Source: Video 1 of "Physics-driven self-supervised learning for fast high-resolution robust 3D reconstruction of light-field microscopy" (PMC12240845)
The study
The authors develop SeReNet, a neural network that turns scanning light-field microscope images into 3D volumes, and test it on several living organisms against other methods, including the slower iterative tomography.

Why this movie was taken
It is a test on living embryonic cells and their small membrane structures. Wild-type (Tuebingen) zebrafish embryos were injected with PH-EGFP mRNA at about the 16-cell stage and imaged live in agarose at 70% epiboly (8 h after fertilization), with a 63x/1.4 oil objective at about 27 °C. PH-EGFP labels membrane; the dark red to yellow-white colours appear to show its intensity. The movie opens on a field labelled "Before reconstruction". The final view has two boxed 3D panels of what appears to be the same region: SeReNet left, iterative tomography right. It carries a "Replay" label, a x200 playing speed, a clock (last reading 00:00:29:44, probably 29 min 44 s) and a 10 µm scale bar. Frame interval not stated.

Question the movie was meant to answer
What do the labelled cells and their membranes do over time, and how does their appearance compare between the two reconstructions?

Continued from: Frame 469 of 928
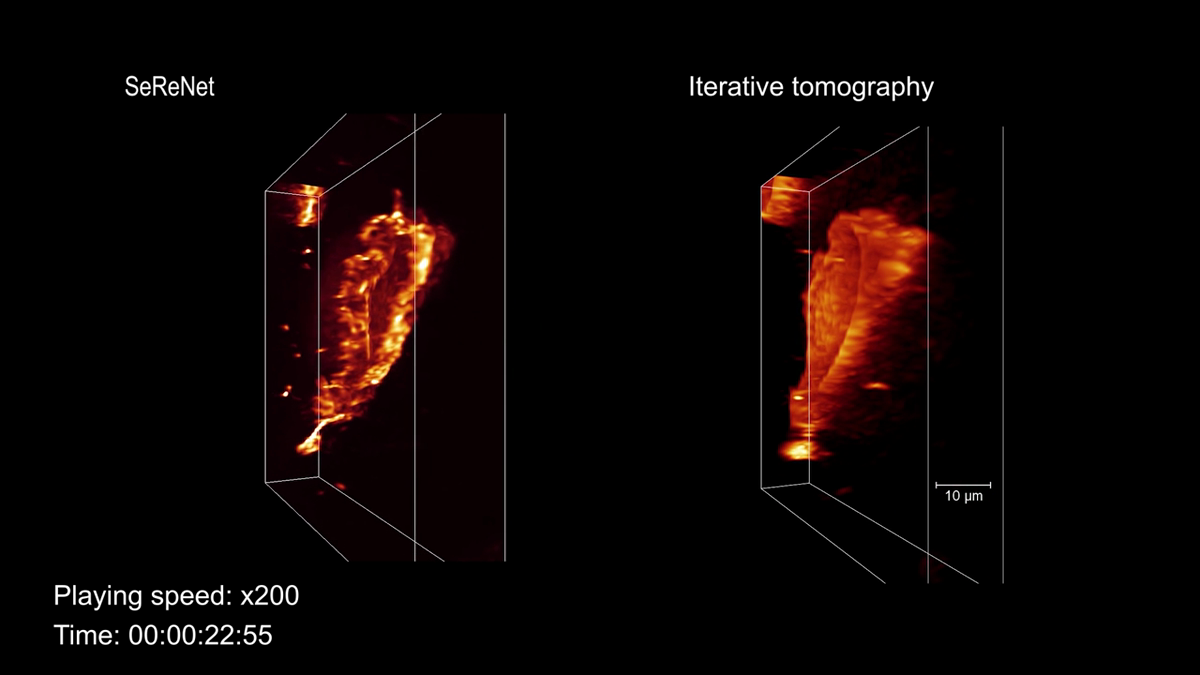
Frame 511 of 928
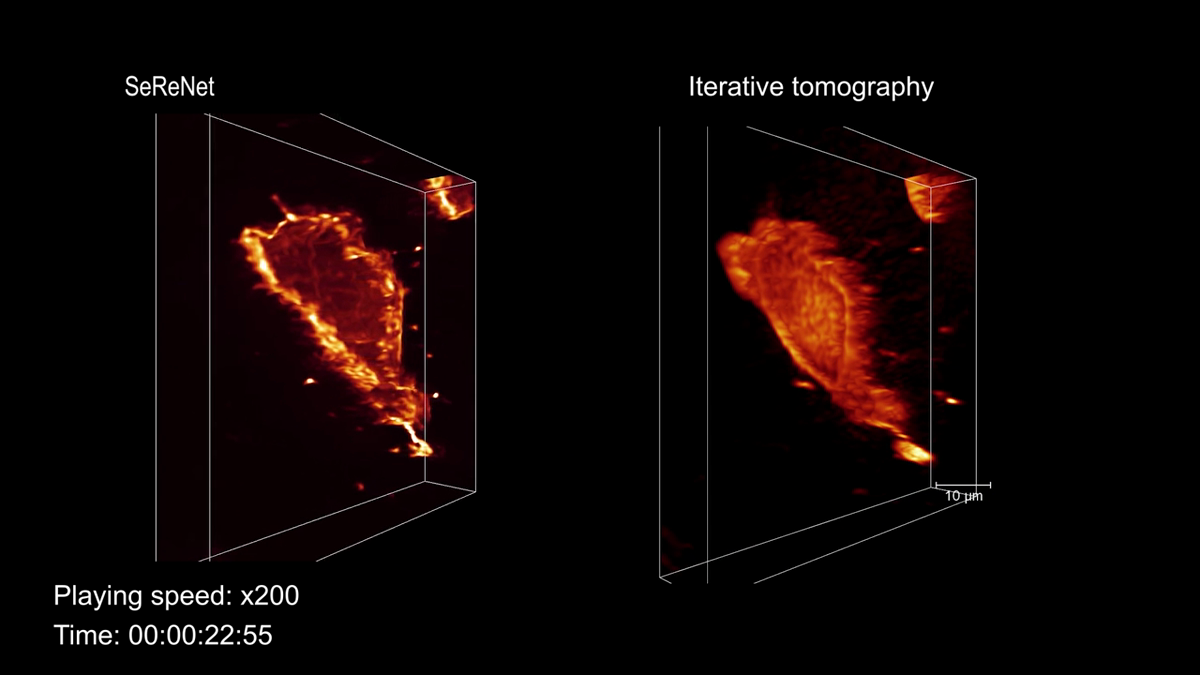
The cell is still held at 22 min 55 s. The turn passes through an edge-on view to its opposite face, so nothing here is migration or contraction. Edge-on in SeReNet the body fills roughly 8–10 µm of depth, against a length of about 65 µm including the tail. It may be a cell spread along a substrate or squeezed between embryonic layers, though neither is labelled. This depth is only a minimum, however: the body ends flat at the boundary of the imaged volume, which is itself only about 13 µm deep.

SeReNet's bright rim persists edge-on as a patchy wall running through the depth, so steep, folded side membrane is a sufficient explanation for the bright border, without extra phosphoinositide. Within it, the opposite face is dim with fine lines, possibly shallow membrane folds. The thread and bulb remain joined, supporting a real tail.

My thick-body-and-lamella reading needs a caveat: tomography's body also ends flat against the volume's boundary, so its smooth face and contour may partly mark where the thick part of the cell is cut off.

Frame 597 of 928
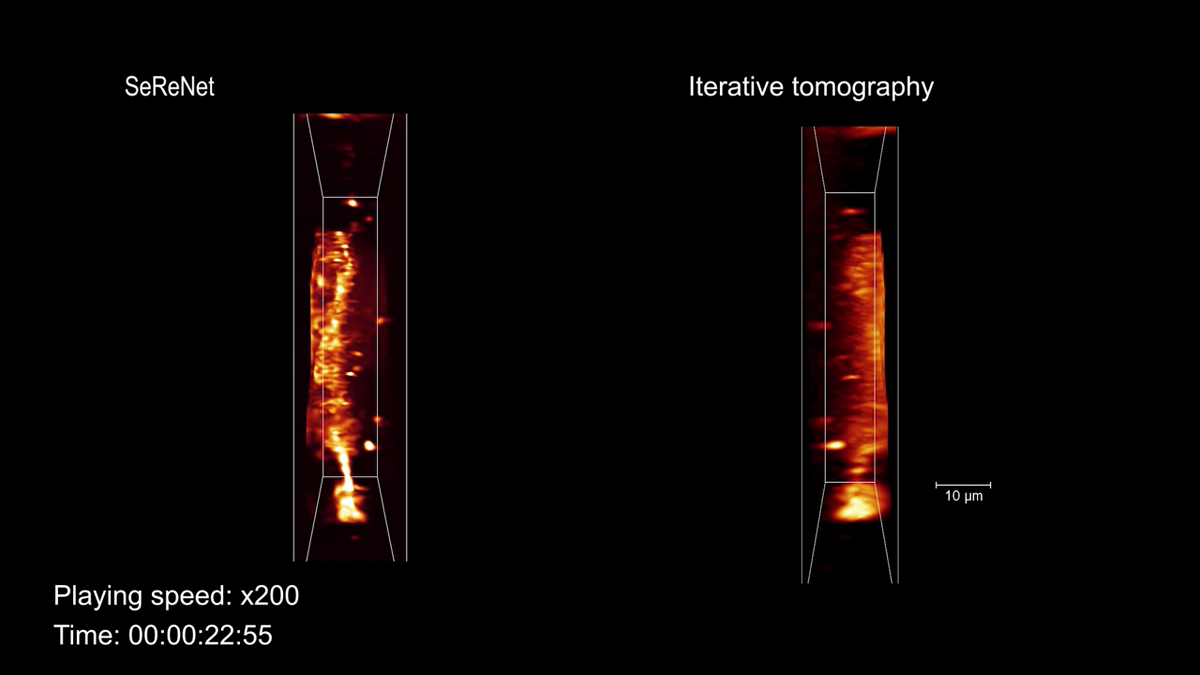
The cell is still held at 22 min 55 s, and the turn back through face-on to edge-on shows no migration or contraction. Face-on, its polarity is intact: a scalloped, spiked front, short spikes along both flanks, and a tail thread still joined to its bulb. SeReNet outlines the bulb as a small membrane loop, suggesting a swollen attachment or retraction end rather than a solid knot.

Edge-on, the body ends in a flat side at the volume boundary in both reconstructions, but on opposite sides. Small spots around the cell are swapped in the same way, lying at matching heights but on opposite sides in depth. The two therefore probably agree about the cell, with one simply displayed reversed in depth. If so, the same face is cut off in both, and the roughly 8 µm of thickness seen in SeReNet is only a minimum. Tomography's curved contour lies around that flat face, so it probably outlines where the thick part of the body meets the boundary, rather than a nucleus. Small spots also stretch along depth in tomography, blurring its thickness further.

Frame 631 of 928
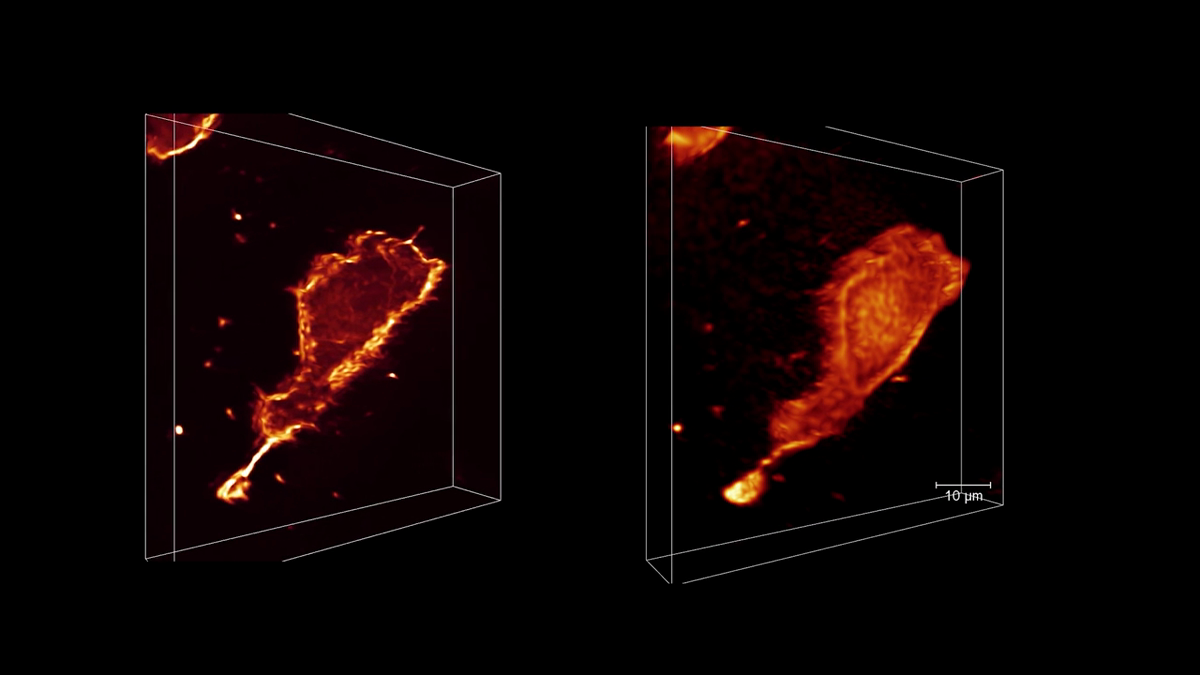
The cell does not migrate or change shape here. It appears to be held at the same instant, although the clock is now hidden, and it turns from edge-on to oblique with the same front, flank spikes, thread and bulb.

The oblique view shows how the cell tapers. In both reconstructions the tail and bulb sit away from the flat side of the body, so the cell probably narrows onto an attachment at a different depth from its broad front. In SeReNet the rear neck is a ragged mesh of short membrane pieces, as expected if withdrawing membrane crumples and leaves retraction fibres while the foot holds.

In tomography the curved contour now looks like a long loop, narrowing rearward like the body and enclosing a brighter, grainy area. That shape suits the outline of the thick cell body, cut off at the volume's limit, better than a round nucleus. SeReNet shows only faint lines along parts of it. The thin front spike is clear only in SeReNet, and tomography breaks the tail thread into beads, so such fine processes remain less certain there.

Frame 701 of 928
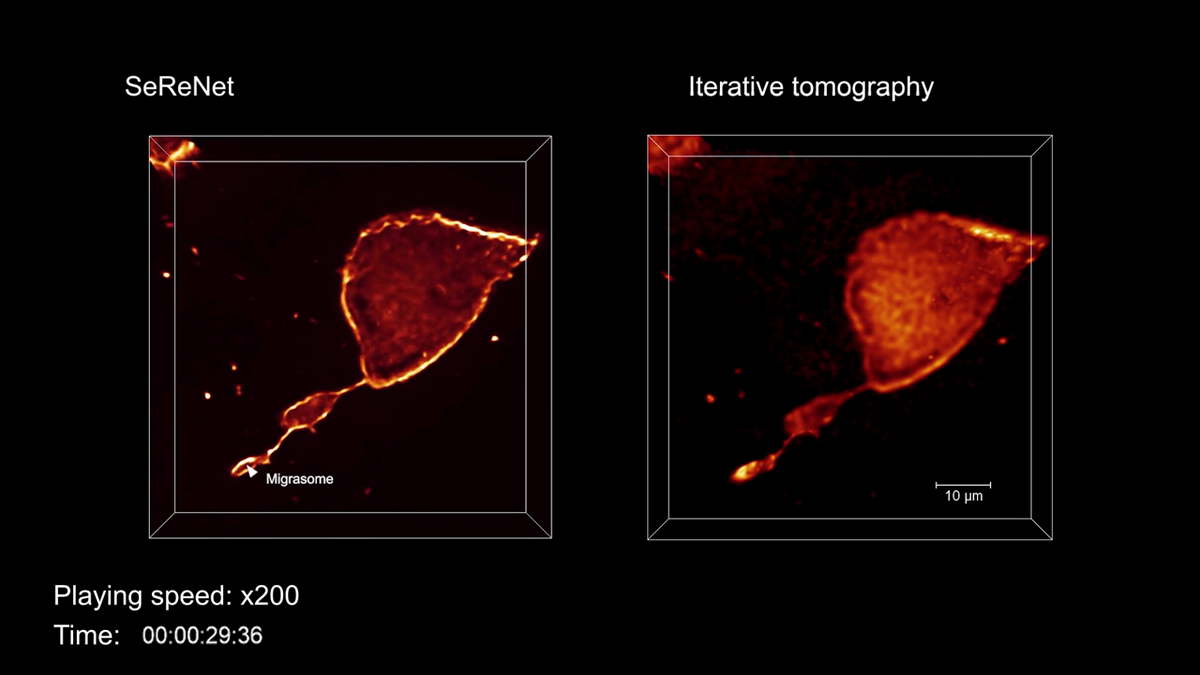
The cell is moving again and leaving a membrane trail. In about 6.5 minutes its front corner advances roughly 9 µm and the rear body keeps pace, while the terminal bulb shifts only about 3 µm. The broad rear neck narrows, most sharply in the last 90 seconds, to a thread about 5 µm long, leaving a spindle-shaped swelling behind. Actomyosin contraction against an adhesive tail probably drives this; tension can bead such membrane tubes.

The authors label the bulb a migrasome, a membrane vesicle formed on a retraction fibre. In other work, zebrafish gastrula migrasomes carry the chemokine Cxcl12 (PMC10698254), but here the bulb remains attached, and no release or cargo is visible. At over 5 µm long and about 2 µm wide it is longer than most migrasomes, about 0.5–3 µm (PMC10165304), perhaps because it began as the cell's foot. The new swelling may be only trapped cytoplasm.

At the front, the edge between lobe and corner hollows, then straightens into a thick bright rim, suggesting tension or folded membrane. Tomography's curved contour becomes the body's rear outline as the neck withdraws, so it follows the thick part of the body, whether or not the volume's limit also cuts that part off.

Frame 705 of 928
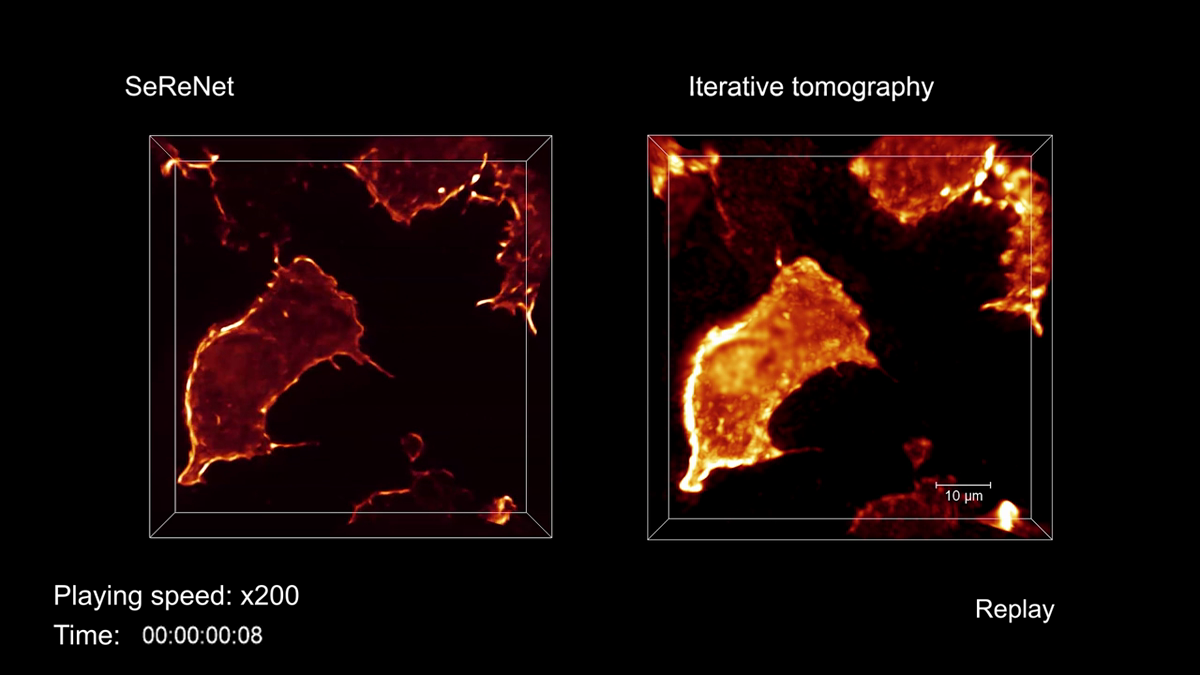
The cells have not reversed: the clock returns to 8 s and the recording replays, with the large cell's arched body, corner processes and broad foot, and its neighbours, back as they were at the start. The last view before this, at 29 min 52 s, still shows the bulb and spindle-shaped swelling joined to the body, so no migrasome is seen to detach.

Setting start beside end gives the net result. The cell body travelled roughly 32 µm in about 30 minutes, just over 1 µm/min, while the foot, now the bulb, moved only about 9 µm. My picture of a fixed foot was too strict: it crept or slipped under tension, but lagged enough to be drawn into a tail. The labelled neighbours mostly left view too, moving the same general way as the large cell but at differing rates. That fits a stream of cells following a shared cue, with some carriage by the surrounding tissue possible; the lagging foot argues against drift of the whole sample.

Tomography shows the body much brighter now than at the end, unlike SeReNet, so bleaching, depth or display scaling could explain this better than falling phosphoinositide.

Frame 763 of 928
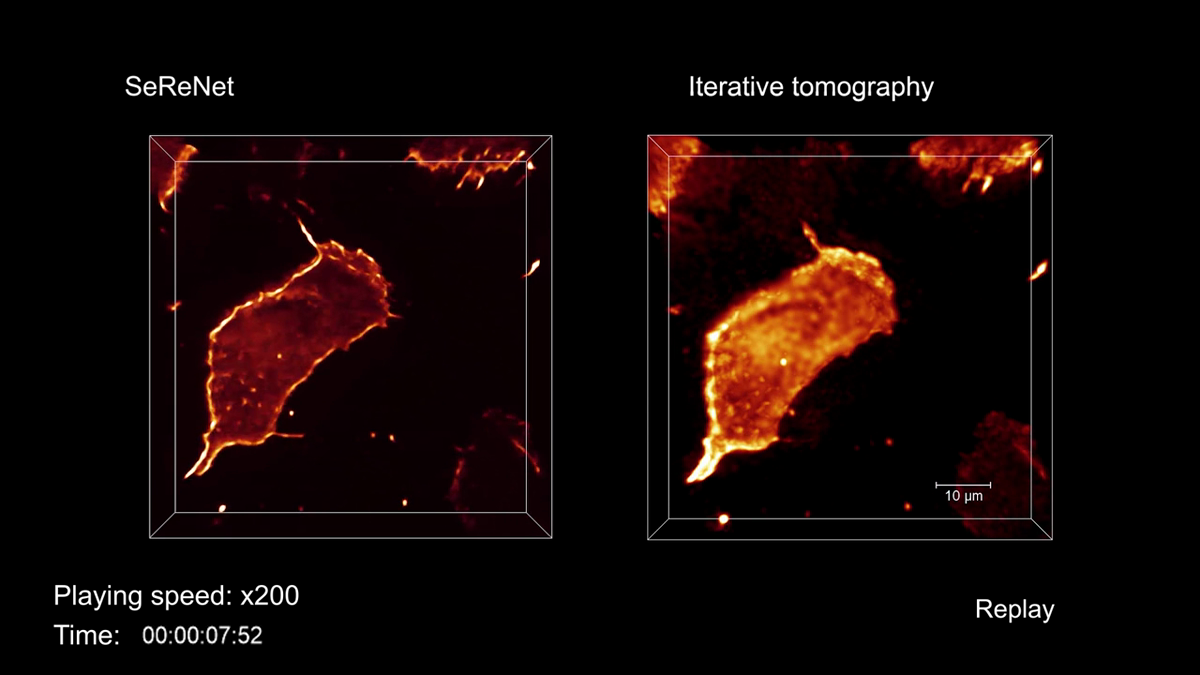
In this replay the large cell re-enters its shift from arched to polarised, and the order of events is clearer. The front corner and its process are drawn outward until about 3 min. The process then shortens and is gone by about 6.5 min as the rounded front spreads past it, reaching about 7 µm forward by 7 min 52 s. The lower corner's process shortens to about 4 µm by 4.5 min but then lengthens again to about 7 µm, so my early view that the front corner held longest had the order backwards, and this process is not simply collapsing.

The foot barely shifts while the body above it slides forward. It narrows into a double-edged strand, probably a tail stretched between adhesion and contraction. The front spike lengthens to about 7 µm. Its tip moves outward while its base is carried forward, so it probably grows rather than merely being pulled out. A second line behind the front edge suggests a ruffle or fold.

The ragged cell's neighbour becomes spiky along its trailing edge as it recedes, fitting retraction fibres. Bright spots now scattered between cells could be shed membrane, but their source is unseen.

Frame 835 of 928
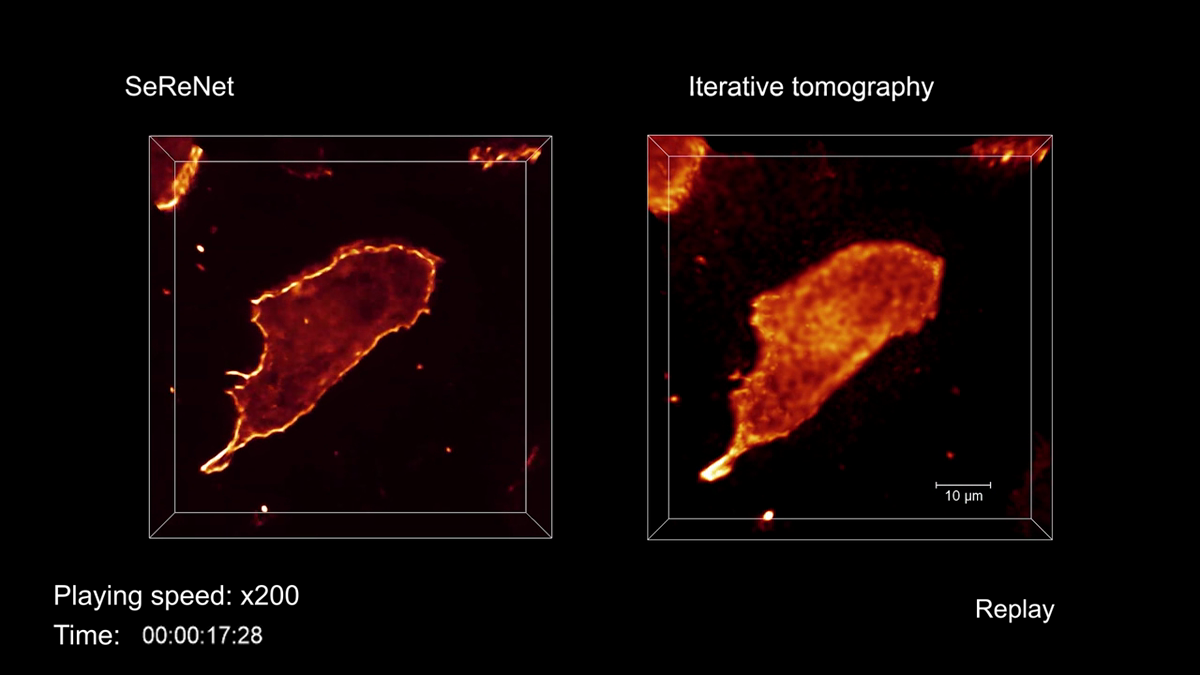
The cell consolidates into a single broad front while its rear gives way. The front filopodium-like spike forks briefly near 10 min, reaches roughly 10 µm by about 11.5 min, shrinks to a stub by 12 min 40 s and is gone by 14 min 16 s. Its tip points at the faint edge of a weakly labelled neighbour, though contact is not resolved. Slow extension followed by rapid loss suggests actin growth, then detachment and retraction, although the advancing edge also overtakes its base. Tomography shows the outer half of the spike only faintly at its longest.

A notch where the spike stood separates the front from a bulging flank, then fills, leaving a nearly straight edge. The front advances about 10 µm in 9.6 minutes.

The lower corner's process, about 7 µm long at first, shrinks to a stub within about a minute and is gone by 12 min. The opposite rear flank becomes spiky before hollowing inward from about 14 min, probably as local attachments release unevenly under contraction. The foot creeps only about 3 µm, and the double-edged tail narrows into a strand ending in a small loop, the forerunner of the bulb.

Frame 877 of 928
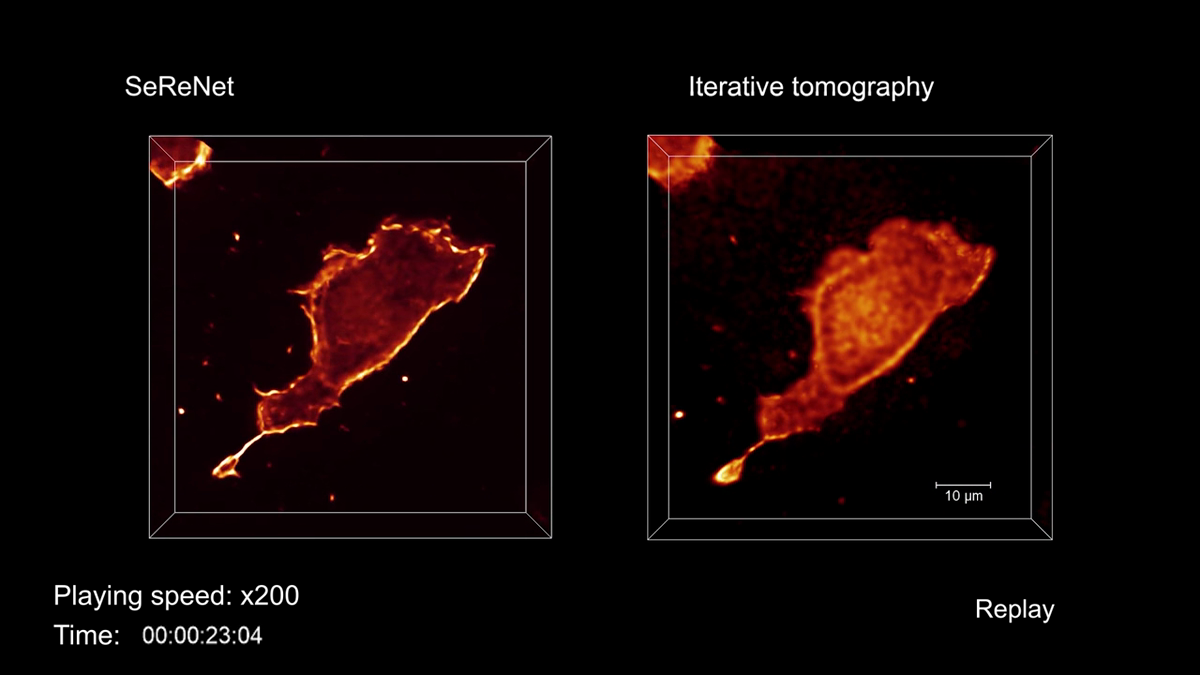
The cell now moves its bulk forward and leaves a thinner rear behind. Over 5.6 minutes its front corner and flank corner advance about 8–9 µm, but the bulb moves only 2–3 µm. The hollow behind the flank therefore lengthens, and the rear narrows from about 13 to 6 µm. This fits actomyosin contraction pulling the cell body ahead of a lagging adhesive tail. The double-edged strand collapses progressively into a thread, but its end stays two-edged, so by about 21 min a closed PH-EGFP loop roughly 5 µm long and 2 µm wide remains. The bulb is therefore a remnant of the foot at the end of a retraction fibre, still joined to the cell, rather than a visible swelling of an already thin fibre.

In tomography, the curved contour, faint at the start, is clear again by about 18.5 min, travels with the cell, then closes behind the bulk as the neck withdraws. This supports a thick body with thinner margins, although SeReNet shows it only faintly.

The front's notches open and fill within a minute or two, suggesting alternating local protrusion and retraction. I called the new lobe smooth, but SeReNet shows a ragged, spiky edge, which favours a lamella over a bleb.

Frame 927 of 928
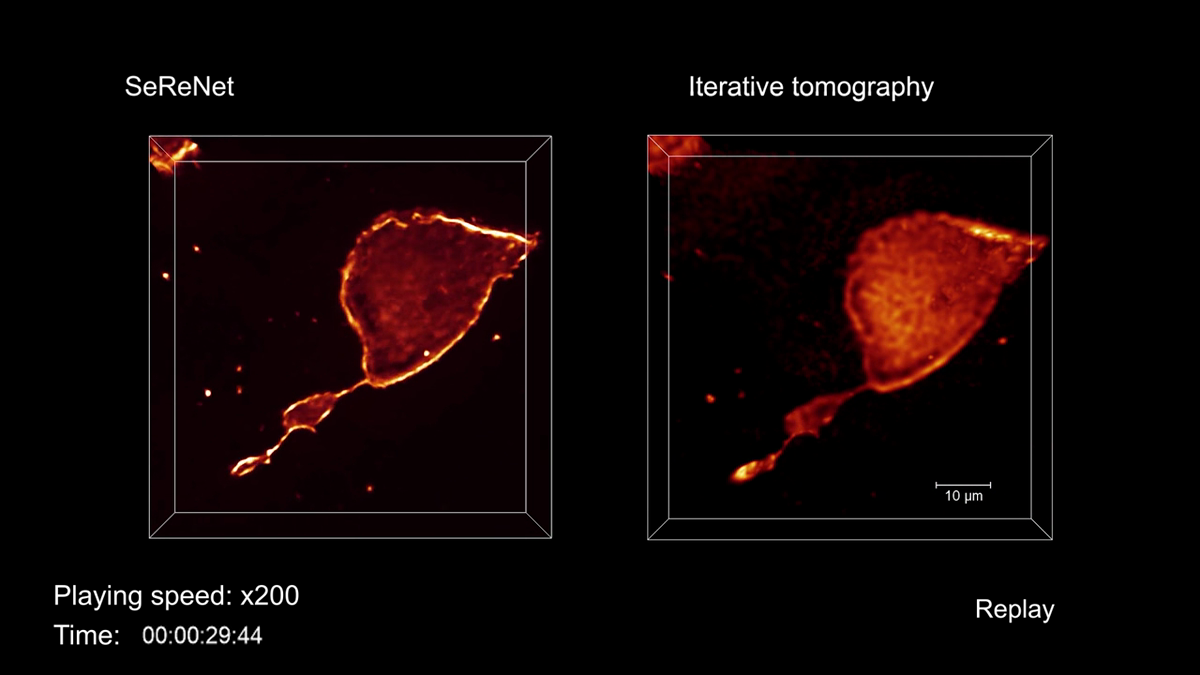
The cell finishes by pulling its bulk off its own rear. Over nearly 7 minutes the front corner and the rear of the main body both advance about 8–9 µm, so the body moves as a unit, while the bulb moves only about 3 µm. The swelling is the former broad rear: that segment is outpaced, narrows, and is nearly cut off when the neck ahead collapses to a thread between about 28 min 20 s and 29 min 10 s. My suggestion of a tube beading under tension is therefore less likely than cytoplasm left in a constricting rear. The bulb elongates, as expected if it is still being pulled, and nothing detaches.

The flank lobe swells and its notch fills by about 25 min, then it shrinks back to tomography's contour, leaving a rounded flank. This fits a short-lived thin lamella beyond a thick body. A front spike lasts only a minute or two before the edge straightens, probably under tension. Both reconstructions agree on this sequence; SeReNet resolves the spikes and thread more sharply.

